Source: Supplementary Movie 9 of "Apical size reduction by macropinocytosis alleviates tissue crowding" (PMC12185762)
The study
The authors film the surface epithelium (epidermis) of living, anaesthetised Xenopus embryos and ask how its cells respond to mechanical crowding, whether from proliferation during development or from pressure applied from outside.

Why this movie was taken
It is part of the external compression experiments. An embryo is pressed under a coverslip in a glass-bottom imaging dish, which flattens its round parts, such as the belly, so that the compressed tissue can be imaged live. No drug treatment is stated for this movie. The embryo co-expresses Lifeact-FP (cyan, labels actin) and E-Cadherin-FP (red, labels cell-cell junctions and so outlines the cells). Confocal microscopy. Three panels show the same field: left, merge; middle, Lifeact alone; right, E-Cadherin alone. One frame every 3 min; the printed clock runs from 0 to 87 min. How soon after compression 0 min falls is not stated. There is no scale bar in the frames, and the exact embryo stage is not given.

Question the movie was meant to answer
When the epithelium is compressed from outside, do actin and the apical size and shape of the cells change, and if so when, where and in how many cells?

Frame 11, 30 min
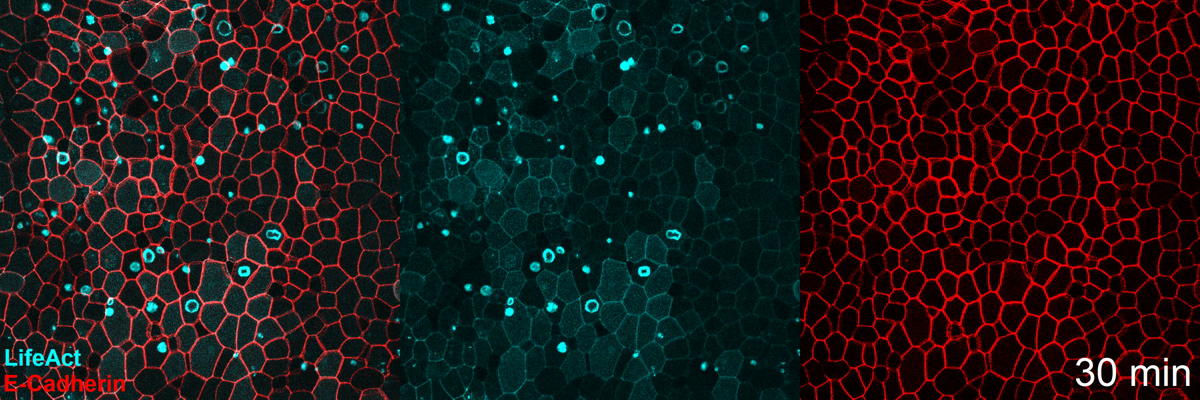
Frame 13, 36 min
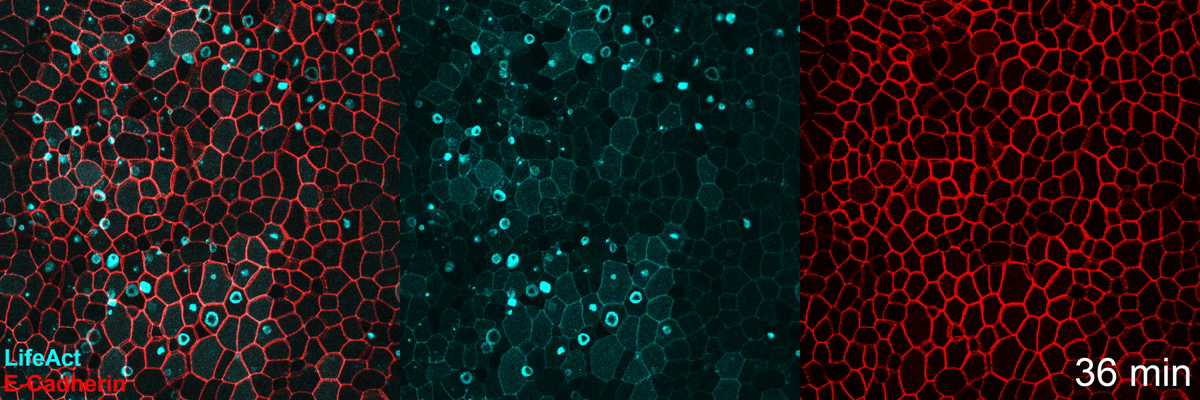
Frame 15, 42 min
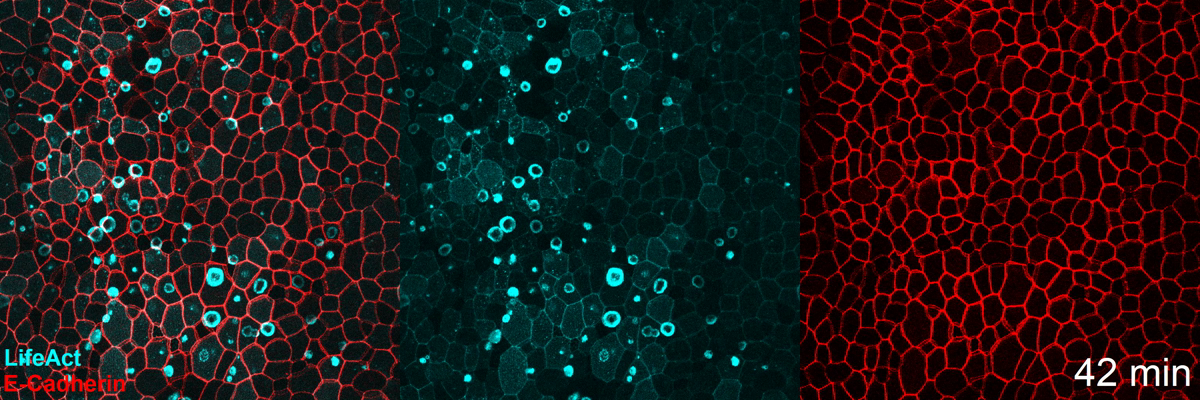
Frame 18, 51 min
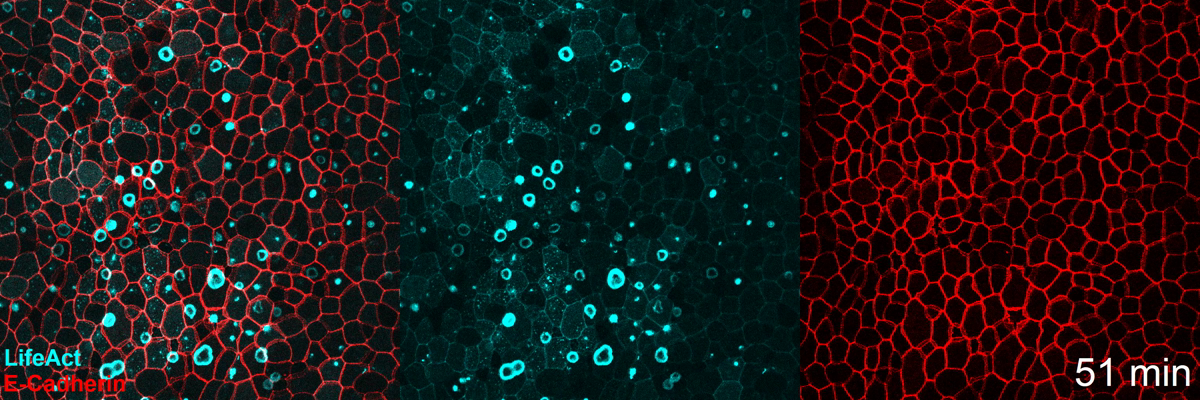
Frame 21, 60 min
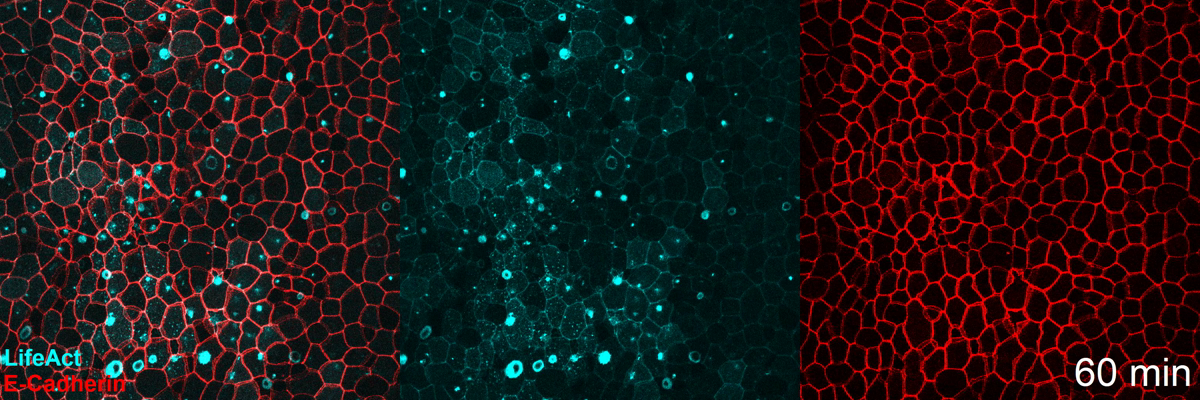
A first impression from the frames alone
Rings of different ages stall open and then many close within one 3 min interval (51 to 54 min), with the last large ones following at 57 to 63 min. Seen: several rings, including modest-sized ones beside the diffuse rounded cell, appear by 39 to 42 min and are still open at 48 to 51 min. At 54 min most of these, the widest ring included, are solid foci. Exceptions are mainly large rings toward one edge, which close at about 57 to 63 min. Earlier rings closed individually within 3 to 6 min. Inference: a shared event such as a calcium or Rho pulse, a drop in pressure or tension, or a pH or ATP change may have released stalled cups. The earlier explanation that size alone sets open time may be incomplete, since movie time or tissue state also seems to matter.

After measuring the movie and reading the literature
Large actin rings linger mid-wave; joint closure unproven
In one squeezed frog embryo, large actin rings that opened after the first half hour often stayed open longer than earlier ones, and although 13 of 20 open rings closed between 51 and 54 minutes, that is not clearly more than their start times and usual open times predict.

The claim most in need of a test came out unsupported: in this movie I cannot show that rings close together because of a shared event. A calcium, Rho, pressure or tension test cannot be run, because none was recorded.

When this epidermis is squeezed, cells throw up circular actin ruffles that close into macropinosomes. The first reader saw rings of different ages shut between 51 and 54 min. That is visible: 13 of 20 open rings close in that step, including 7 of 8 that had been open at least 9 min, while large rings near the lower edge follow at 57-63 min. Focus, sheet position and saturated area do not jump.

But ten rings also close at 45 and ten at 48 min, and five of the thirteen were ordinary one-frame rings. Shuffling durations among rings of similar size and start epoch predicts 10.4 closures at 54 min (p = 0.13); allowing for choice of frame, p = 0.34, or 0.46 for old rings. Looser shuffles gave 0.04-0.09 for that frame, and automated tracks 14 against 13.9 expected. The test finds complete planted synchrony; its power for a weak pulse is unknown. Some long rings narrowed before closing. Movie 10 shows no joint closure.

The reader's second thought, that size alone does not set open time, holds in this movie. I rescored the large rings blind, in shuffled rows with no clock and equalised brightness. Two of 22 that opened by 33 min stayed open for three or more frames, against 16 of 30 that opened later (p = 0.001); in a narrow size window, 1 of 19 against 11 of 23. The long ones concentrate in openings at 36-45 min (14 of 22) and thin out afterwards (2 of 7 at 48-54 min).

Results against it: small rings show no significant change (p = 0.14); all automated tracks pooled give r = 0.05; and in Movie 10, scored blind, only 1 of 22 early and 2 of 18 later large rings lasted that long. So it is a lead from one embryo, not a rule for compressed skin.

The paper plots the wave (Fig. 5b) and the duration of constitutive ruffles (Fig. 1d, tail to nearly 18 min), so long events are within its range; I found no plot of open time during compression. The nearest outside work, in Dictyostelium, has each cup closing after its own stall, with variable lifetimes. That suffices here. A fair test would be 10-20 s imaging of several embryos with a calcium or tension reporter, scored blind.

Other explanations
1. Shared release (calcium or Rho pulse, pressure or tension drop), about 0.12. For: 7 of 8 old rings close at 54 min, spread over the field. Against: 7 of 20 open rings stay open (62, 63, 65, 74, 75, 77, 80); scanned p = 0.34-0.46; no jump in sheet motion; gradual narrowing in some; no repeat in Movie 10. A weak or partial pulse is not excluded at 3 min sampling.
2. Focus jump that makes rings look filled, about 0.03. Against: sharpness nearly unchanged, other rings visibly open in the same frame, and filled foci shrink onward.
3. Display saturation filling the holes, about 0.05 as the whole cause. Foci are saturated, so closure frames may be off by one; the saturated area did not rise at 54 min.
4. Size alone sets open time, about 0.1. Against: in the 140-230 px2 window, 1 of 19 early vs 11 of 23 later rings stay open for 3 or more frames. For: peak size is read over a ring's whole life, so longer life can raise it; no movie-time effect in Movie 10.
5. Scoring bias behind the longer duration, about 0.1 after the blind rescoring (blind vs unblinded rho = 0.92). The same person scored both, and the rows had been seen before.

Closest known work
Nearest: PMC12185762 (source, opened): same rings, same wave, baseline ruffle duration; what is left is that large rings opening at 36-45 min in this one movie stay open longer, and that no joint closure is demonstrated.
PMC7614961 (opened, passages): Dictyostelium cups close after their domain stops expanding; lifetimes vary 30-130 s, and in the model the largest vesicles take longer to close. Same: variable lifetime and a local stall before closure. Differs: single amoebae, seconds, no tissue wave.
PMC7616836 (opened, passages): stalled-wave review; continued rim actin plus membrane tension close each cup.
PMC10916863 (opened, passages): Hydra epithelium; stretch, Piezo activators and calcium influx inhibit or deplete cups. It concerns cup frequency, not timed closure.
PMC5481797, PMC4289068 (abstracts only): circular dorsal ruffles as actin fronts.

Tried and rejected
Focus, sheet shift and saturation were checked and rejected as the cause. Automated tracking was noisy (flickering hole score, merged neighbours; correlation 0.54-0.60 with by-eye durations). One batch printed no numbers and was rerun. The weak rise in Movie 10 durations did not hold as longer-lived rings under blind scoring. One exceptional Movie 10 ring stays open about 50 min, a single case. In the blind sheets, artefact rows, a touching case and a duplicate of that ring were left out.

